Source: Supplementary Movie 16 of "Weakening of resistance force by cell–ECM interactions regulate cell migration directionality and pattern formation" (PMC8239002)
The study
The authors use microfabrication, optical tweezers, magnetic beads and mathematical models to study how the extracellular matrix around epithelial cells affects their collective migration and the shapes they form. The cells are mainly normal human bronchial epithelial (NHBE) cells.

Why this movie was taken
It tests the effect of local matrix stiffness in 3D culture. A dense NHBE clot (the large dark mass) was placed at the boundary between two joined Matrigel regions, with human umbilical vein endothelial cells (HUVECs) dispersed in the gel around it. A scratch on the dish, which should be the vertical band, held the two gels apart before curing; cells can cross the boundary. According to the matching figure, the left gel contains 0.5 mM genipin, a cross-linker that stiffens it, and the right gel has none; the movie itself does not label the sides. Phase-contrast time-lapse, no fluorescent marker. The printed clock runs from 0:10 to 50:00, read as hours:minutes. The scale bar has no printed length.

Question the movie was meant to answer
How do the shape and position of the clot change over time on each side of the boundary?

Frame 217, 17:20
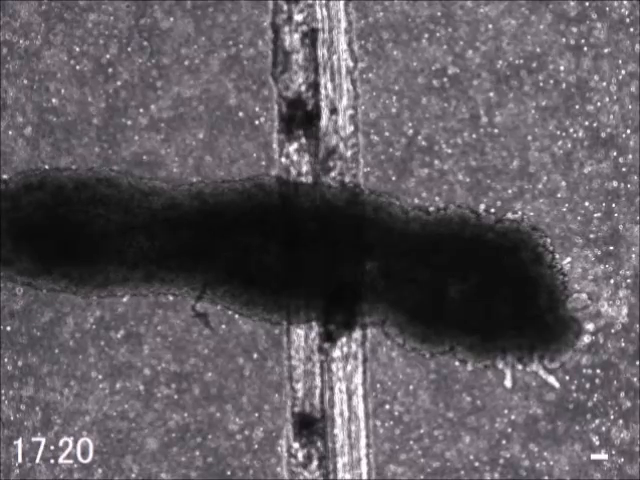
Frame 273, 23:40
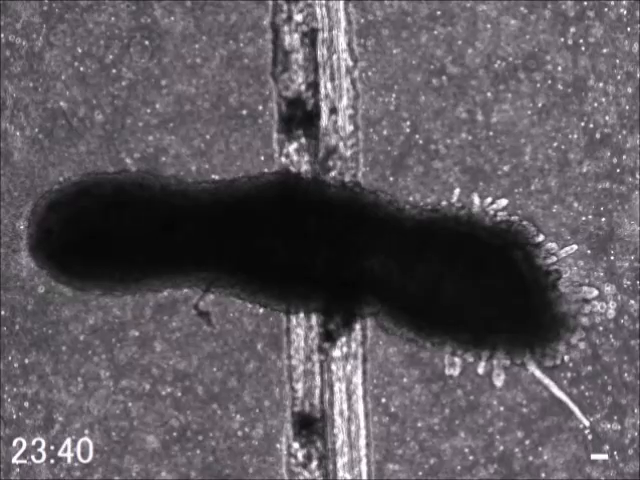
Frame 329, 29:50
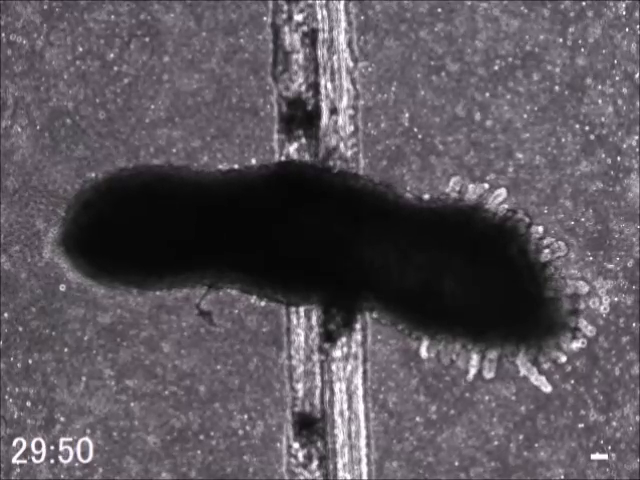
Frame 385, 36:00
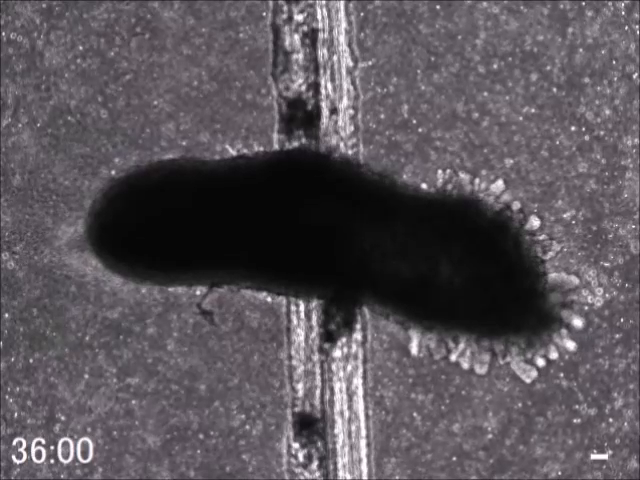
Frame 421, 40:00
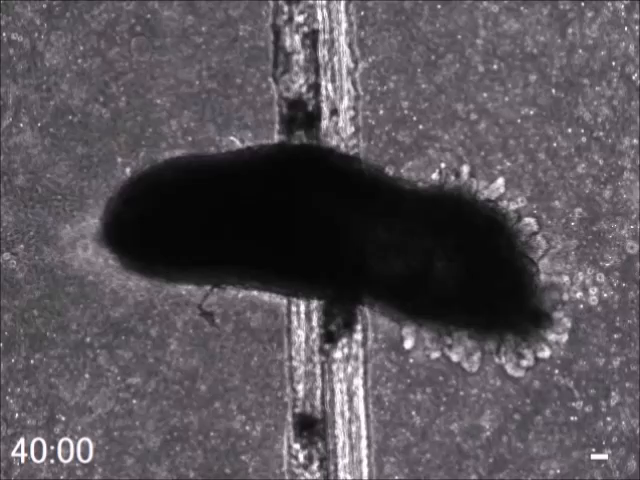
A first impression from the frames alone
One cohesive clot keeps a budding end and a smooth end, although both ends are free and rounded. Seen: from about 13:00 short bright buds appear on the presumed softer-side lobe and later form a dense fringe on both flanks and the tip. The opposite cap, fully visible from about 20:10, stays smooth to 50:00 apart from transient spikes near the junction. Both ends are convex and retracting, so having a free end, high curvature or shared tissue tension does not alone predict budding. Inference: the local gel gates protrusion without changing the whole-tissue programme, and the bud-competent state does not spread through the epithelium to the other end. Softness, gel chemistry or ligand availability changed by genipin, and endothelial signals could each be the gate.

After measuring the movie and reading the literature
Buds form only in the untreated gel
In one filmed clot of human airway cells, buds grew where the gel was untreated and not where it was cross-linked with genipin, a result that the source paper already reports for this same clot.

A dense clot of bronchial cells lies across two joined gels, labelled in Fig. 7e as 0.5 mM genipin on the left and none on the right. What cannot be tested comes first: there is one such clot, no swapped sides, no stiffness change without genipin, and no marker for bud competence.

The observation holds in that 1 of 1 clot. Before budding, flank texture was equal (9.0 left, 9.6 right). At 29:50 the right flank and tip read 22.6 and 28.0, the left cap and flank 9.1 and 8.7. Bright edge peaks went from 5 to 13 on the right, and stayed at 2-6 on the left without stalked buds. First stubs are visible by about 11:40. The left cap can be judged only from about 20:10, and a haze later spreads in front of it.

Several measurements complicate a simple split. Most counted buds are at the right tip, 10 of 13 at 50:00, and the flank counts are small. That tip was rougher before budding and is the sharper end. Spots that are probably HUVECs began at similar density, but before budding there were 39-42 per 10,000 pixels beside the left margin against 55-71 beside the right. Since HUVECs can drive bronchial branching, endothelial signals remain a serious rival, possibly as an effect of genipin.

The gel treatment is still the best cause, at about 80%, because the paper's separate clots agree: one shown at 0 mM is fringed, one at 0.5 mM is smooth (Fig. 7c). Whether the route is stiffness, blocked degradation, ligands, HUVECs or toxicity is untested; the genipin viability limits known from other cells do not settle it. Both ends are free, convex and retracting, by about 98 px left and 40 px right after 23:40, so such an end was not sufficient for budding here. That a competent state fails to spread is inference: left cells may be competent but blocked.

The result is in the source paper. Its text says branches formed only without genipin, none by 30 hours with it, and that the genipin side shrank more; Fig. 7e shows this clot. Supplementary Fig. 5 shows branching without a split gel. Nearest work elsewhere directs budding of gut organoids by local gel change. The Peer Review File could not be decoded, and the Reporting Summary search gave no replicate count. I score the finding low.

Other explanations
1. HUVEC number or signalling near the margin (about 20-25% as the main route; it can itself be a consequence of genipin). For: spots 18-75 px from the edge started nearly equal (left 58.8 and 60.3, right flanks 61.6 and 66.3, right tip 76.0 per 10^4 px at frame 75), but before budding, at frame 133, were 39.3 and 42.3 on the left versus 59.1, 55.0 and 70.6 on the right. The budding side and especially its tip therefore had more. HUVECs induce VA10 bronchial branching through soluble factors (PMC3002372). Against: away from the clot the start was similar and both sides declined; spots are a phase-contrast proxy affected by focus and gel optics, and the left flanks still had dozens of spots but no stalked buds.
2. Genipin toxicity to NHBE or HUVEC (about 10%). For: faster spot loss on the left; a soluble-genipin limit of about 0.3 mM for mesenchymal cells. Against: left tissue keeps compacting and retracting; the limit for H1299 is about 0.6 mM. NHBE not tested.
3. Shape or orientation of the clot (about 8%). For: the right end is sharper, and buds are most numerous at it. Against: visible buds also on straighter right flanks, none on the convex left cap, and all-round budding of the round 0 mM clot in Fig. 7c.
4. Focus or opacity hiding left buds (under 5%). Against: left edge and nearby dots are resolved. Buds out of plane are not excluded.

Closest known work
Nearest: PMC8239002 (source, opened): same clot, same result. What is left is only the free-end remark and our local spot counts.
PMC13525618 (opened): intestinal organoids bud into locally softened channels of PEG gel; same local control by the matrix within one epithelium, different tissue and chemistry, no HUVECs.
PMC9858500 (opened): local gel relaxation with little modulus change sets crypt position through curvature and YAP; same local control, different mechanism.
PMC3002372 (opened): HUVECs induce VA10 bronchial branching in Matrigel; uniform gel, no cross-linker.
PMC9957210 (opened): genipin stiffens collagen gels, with viability limits; no branching.
PMC8115695 (not opened; listing): mammary branch elongation and collagen plasticity.

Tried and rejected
Repeated frames, the frame-423 jump and unequal background brightness as causes: rejected. My earlier view that HUVEC number is similar on both sides holds away from the clot at the start but not beside the margin before budding, so it was withdrawn. A first curvature estimate gave nearly the same ~55 px everywhere and was replaced by circle fits. The absolute-brightness bud score was rejected for late left frames because it counts rim and haze. A close-up of the upper-left spikes was cropped and too dark.

